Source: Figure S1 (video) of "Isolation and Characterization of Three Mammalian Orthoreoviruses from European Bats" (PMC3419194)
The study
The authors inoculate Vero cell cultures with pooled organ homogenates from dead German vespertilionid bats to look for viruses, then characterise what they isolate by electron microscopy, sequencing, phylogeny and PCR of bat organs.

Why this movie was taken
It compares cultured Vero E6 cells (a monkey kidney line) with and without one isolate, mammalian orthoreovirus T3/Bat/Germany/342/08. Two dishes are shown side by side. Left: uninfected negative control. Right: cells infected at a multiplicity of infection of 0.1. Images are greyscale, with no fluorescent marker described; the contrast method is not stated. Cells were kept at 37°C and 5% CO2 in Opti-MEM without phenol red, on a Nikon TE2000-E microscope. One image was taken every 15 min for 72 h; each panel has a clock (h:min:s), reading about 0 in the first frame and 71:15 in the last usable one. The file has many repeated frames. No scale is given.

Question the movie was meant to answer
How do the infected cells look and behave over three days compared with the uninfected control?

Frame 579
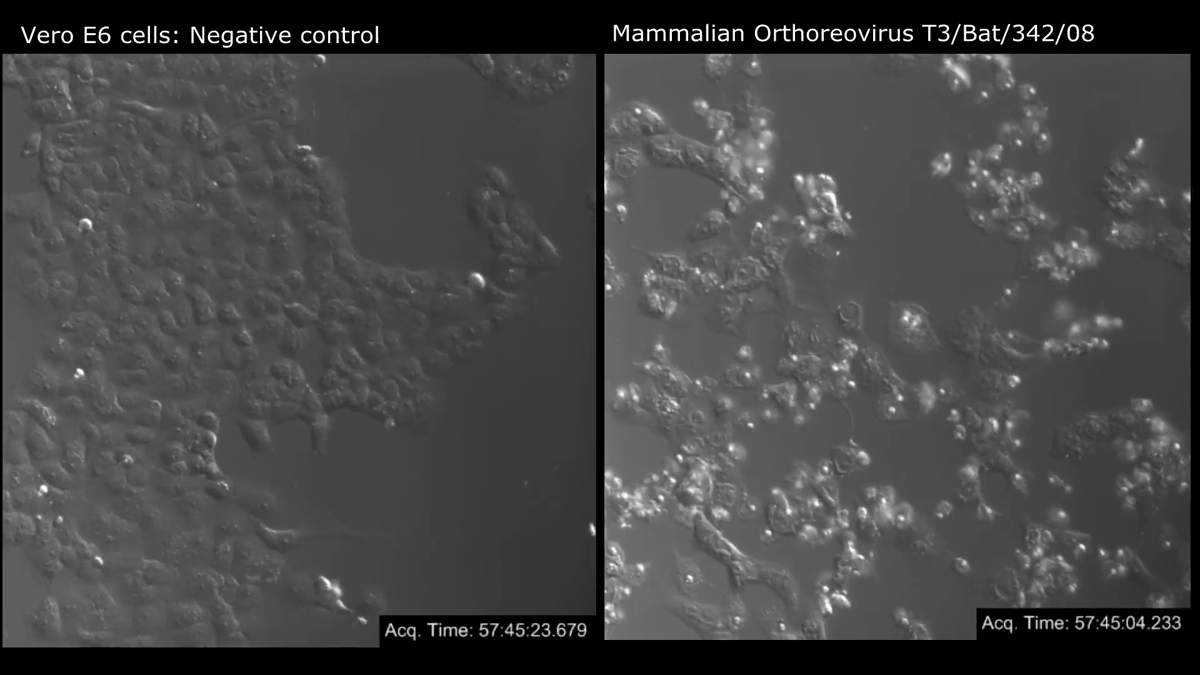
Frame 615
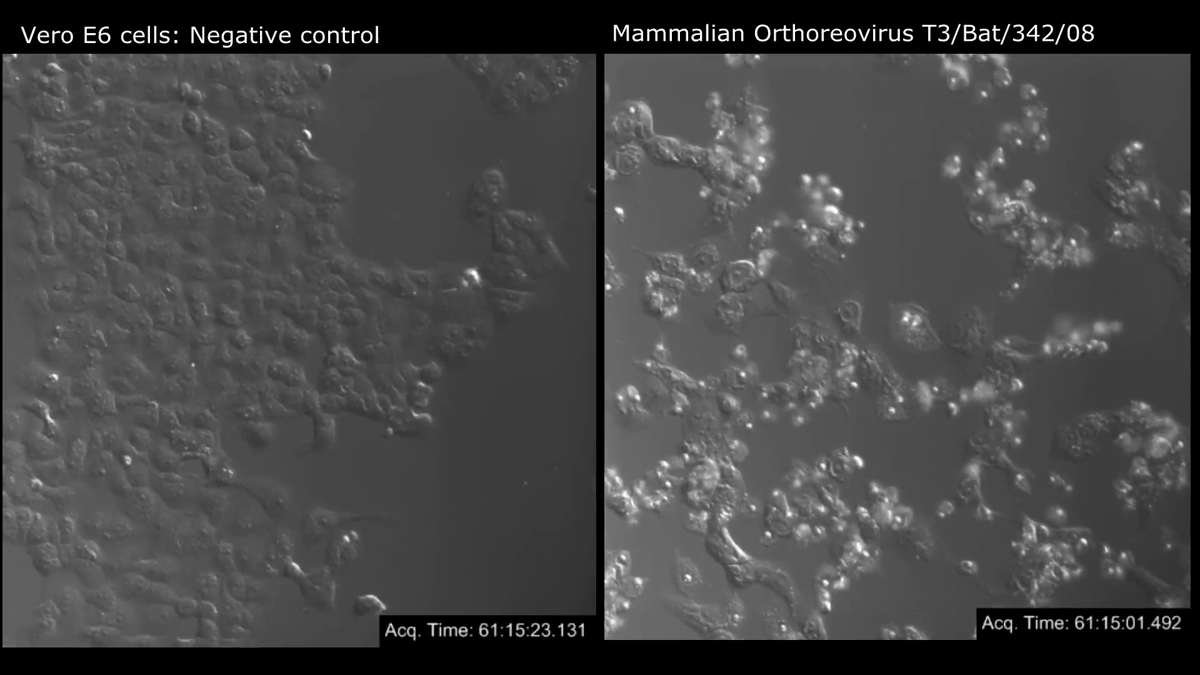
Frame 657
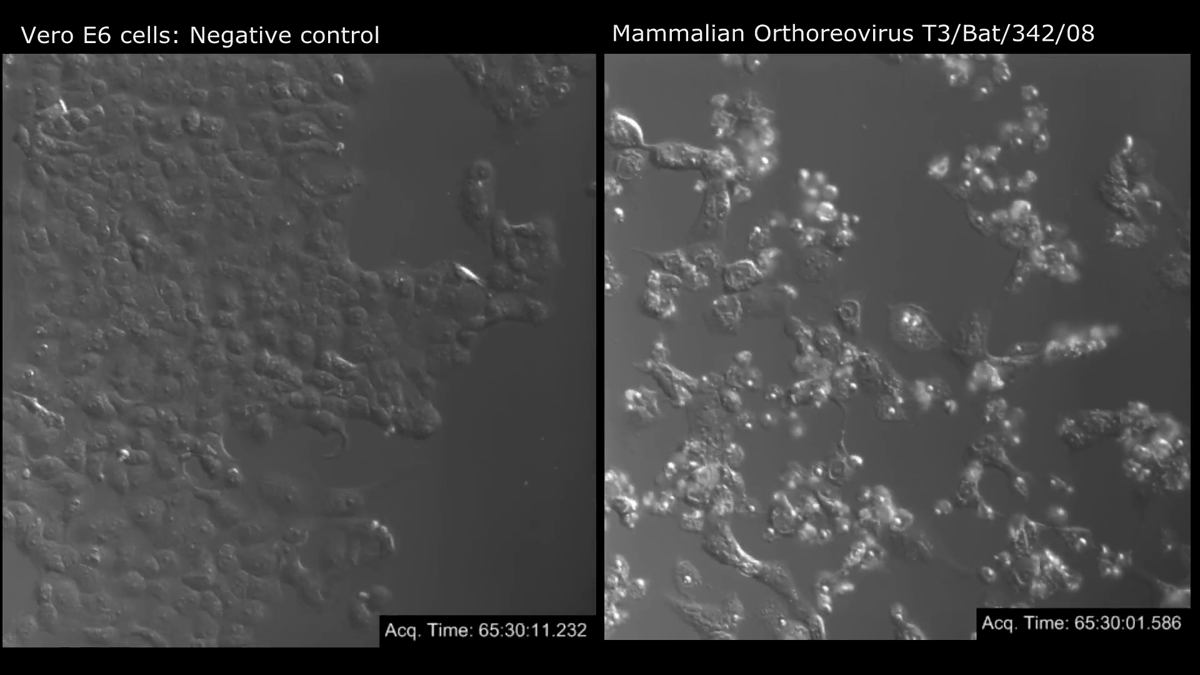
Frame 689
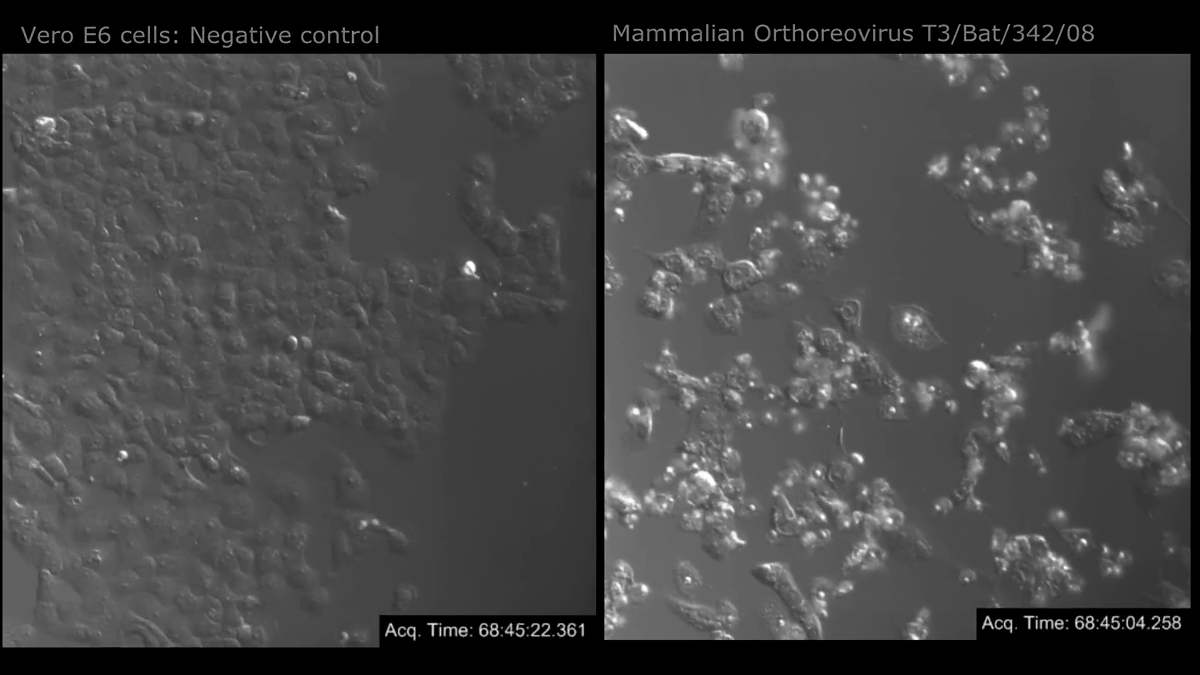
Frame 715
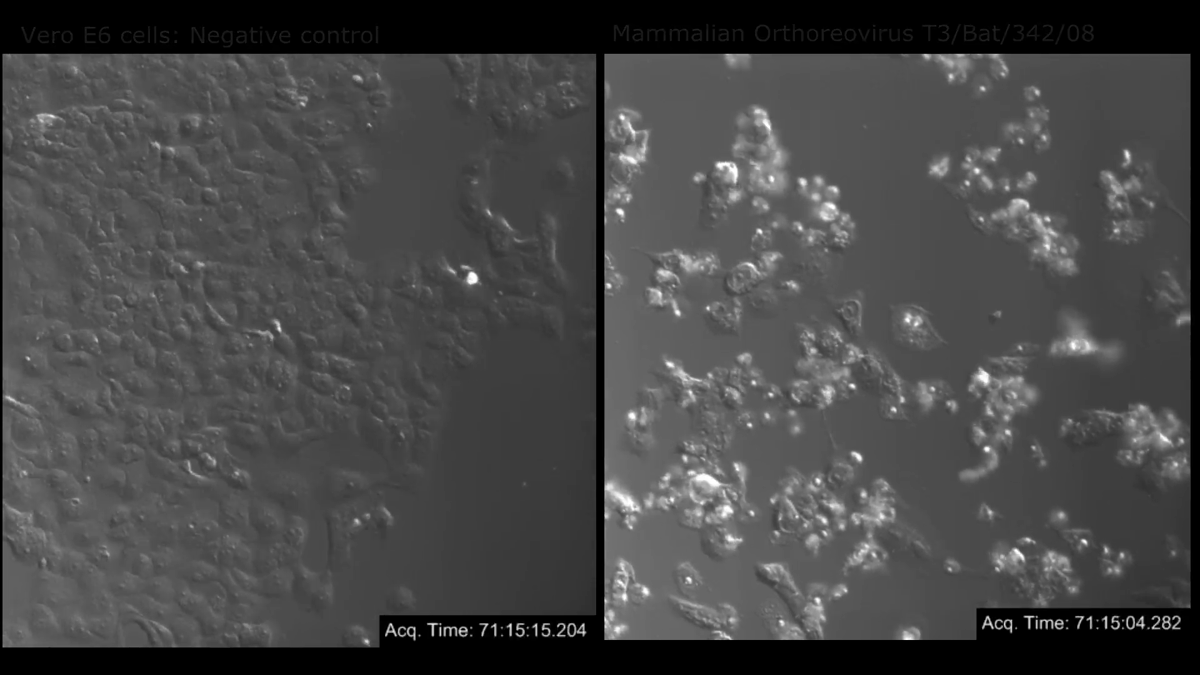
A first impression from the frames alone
A dim, apparently inert cell seems to become strongly contractile after about 62 h. Seen: a faint granular patch stays in place for many hours among remnants. By 63 to 65:30 it narrows to a triangle, and by 67:00 it is a sharp, branched cell with taut arms toward several neighbours, while a clump below has been drawn up to it. Inference: a living cell that looked like debris kept or regained contractility very late. Alternatively, a hidden cell moved in, or passive shrinkage tightened existing fibres.

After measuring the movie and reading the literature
A late-lasting infected-dish cell retracts and detaches
One faint flat cell in the virus-infected dish narrows over several hours, tugs on a neighbour at about 67 hours, tears free and shrinks to a ball, most likely the ordinary last step of virus-caused cell loss rather than a revival of a dormant cell.

Two checks cut against a strong reading, so they come first. The patch's changing texture does not prove that it was alive: 27 of 43 contrast-matched tiles in the infected dish changed as much or more over six hours. And movement around 67 h was common: 26 of 121 tiles moved at least one pixel and 6 also sprang back. No test of viability, infection or myosin can be made on an unlabelled movie.

What is seen concerns one cell. A dim, granular, spread patch beside a bright-centred cell narrows slowly: its upper width falls from 35-38 px at 58-60.5 h to 29 px at 63 h and 18 px at 66.5 h. It then collapses. Textured area falls from 1477 px at 66.5 h to 913 px at 67.25 h. The sharp, branched shape noted by the first reader is a passing stage: by 67.5 h the body is round and bright, the upper arm parts by 68.25 h, and at 71.25 h no spread cell remains.

During the collapse the one neighbour joined to it by a thin lamella moves 1.05 px down and 1.40 px right, towards the link, then recoils about halfway once the link has gone. That is the largest of this neighbour's own 127 half-hour moves. It suggests pulling through the link, although other parts of the field were moving too. The clump is weaker evidence: it rose mainly at 59.5-62 h, before most of the narrowing, and moved away as the patch collapsed. Clump and right-hand neighbour may have supplied part of the tension.

'Inert' is too strong, because the patch changed more than three static references, though no more than typical remnants. 'Became contractile' is unsupported: no non-contractile phase was shown. The best reading, at about 70%, is a cell that lasted late and then retracted, detached and rounded. Two other late structures, picked by eye, thin and part between about 65.5 and 69 h. The control panel stays a near-continuous sheet over the same hours, though single retractions there were not counted.

The source paper states that a cytopathic effect develops, and Figure 1B shows rounded cells at three days. Rounding and detachment of Vero cells by type 3 reovirus, and retraction of dying adherent cells with trailing strands, are published. What remains is a description of one cell and one linked neighbour, of low interest.

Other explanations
(1) Contraction by the clump or right-hand neighbour pulled a dying or passive cell loose: about 13%. For: the clump rose at 59.5-62 h, before most narrowing; the right-hand neighbour moved up to 5 px; 26 of 121 tiles moved in the same half hour. Against: the clump moves away during the collapse, and the body itself rounds and brightens.
(2) A corpse or sheet of debris shrinking or peeling under stored tension: about 12%. For: dim look; texture change no greater than in typical remnants (27 of 43 tiles at least as variable). Against: cell-like spread form with lamella, rounding within an hour, neighbour's largest move. Not excluded without a viability dye.
(3) Revival of a dormant cell: about 3%. No evidence of a non-contractile phase.
(4) A hidden cell moving in: about 1%. None seen entering in sampled frames at 15-30 min spacing.
(5) Stage jolt, refocus or display artefact: about 1%. Two boxes stay within 0.35 px, the tile median move is 0.29 px and tiles move in different directions; the gradient measure is stable.

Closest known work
Nearest: PMC12528690 (passages opened): dying adherent cells, including influenza-infected A549 cells, retract and leave adherent strands, with ROCK1-driven contraction aiding detachment. Same: late retraction of an adherent cell with trailing strands. Differs: labelled apoptosis, other virus and cells, not late survivors.
PMC13398311 (passages opened): Reovirus type 3 in Vero cells causes rounding, progressive detachment and complete monolayer disruption by 72 h at the two higher doses. Same: serotype, cell line, outcome, time. Differs: daily inspection, no single cells.
PMC12607758 (passages opened): caspase-dependent reovirus death of mouse fibroblasts by 48 h. Differs: cells and endpoint assays.
PMC8789724 and PMC3942480 (listings only, not opened): leads on force from apoptotic cells and ROCK1-dependent detachment.
What is left as new: only the description of one late cell tugging one linked neighbour in this strain's infection; no new process.

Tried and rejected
Texture turnover as proof of life: rejected. Against 3 hand-picked references it looked decisive, but 27 of 43 contrast-matched tiles across the field were as variable.
Neighbour tug as an event unique in the field: rejected. 26 of 121 tiles moved at least 1 px and 6 also recoiled. Kept only as exceptional for that neighbour (largest of 127 moves).
Earlier local-correlation map: 34-41% of textured area changed in every interval, which agrees that change is common.
Drift, focus and splicing as causes: rejected.
A larger area estimate from a check included the right-hand neighbour; a check was used. After 67.5 h the box may include residue.
Control panel: viewed at 58-71.25 h. It remains a near-continuous sheet with occasional bright rounded cells and no comparable break-up into remnants, but retraction events were not counted there, so absence of single late retractions in the control is not established.

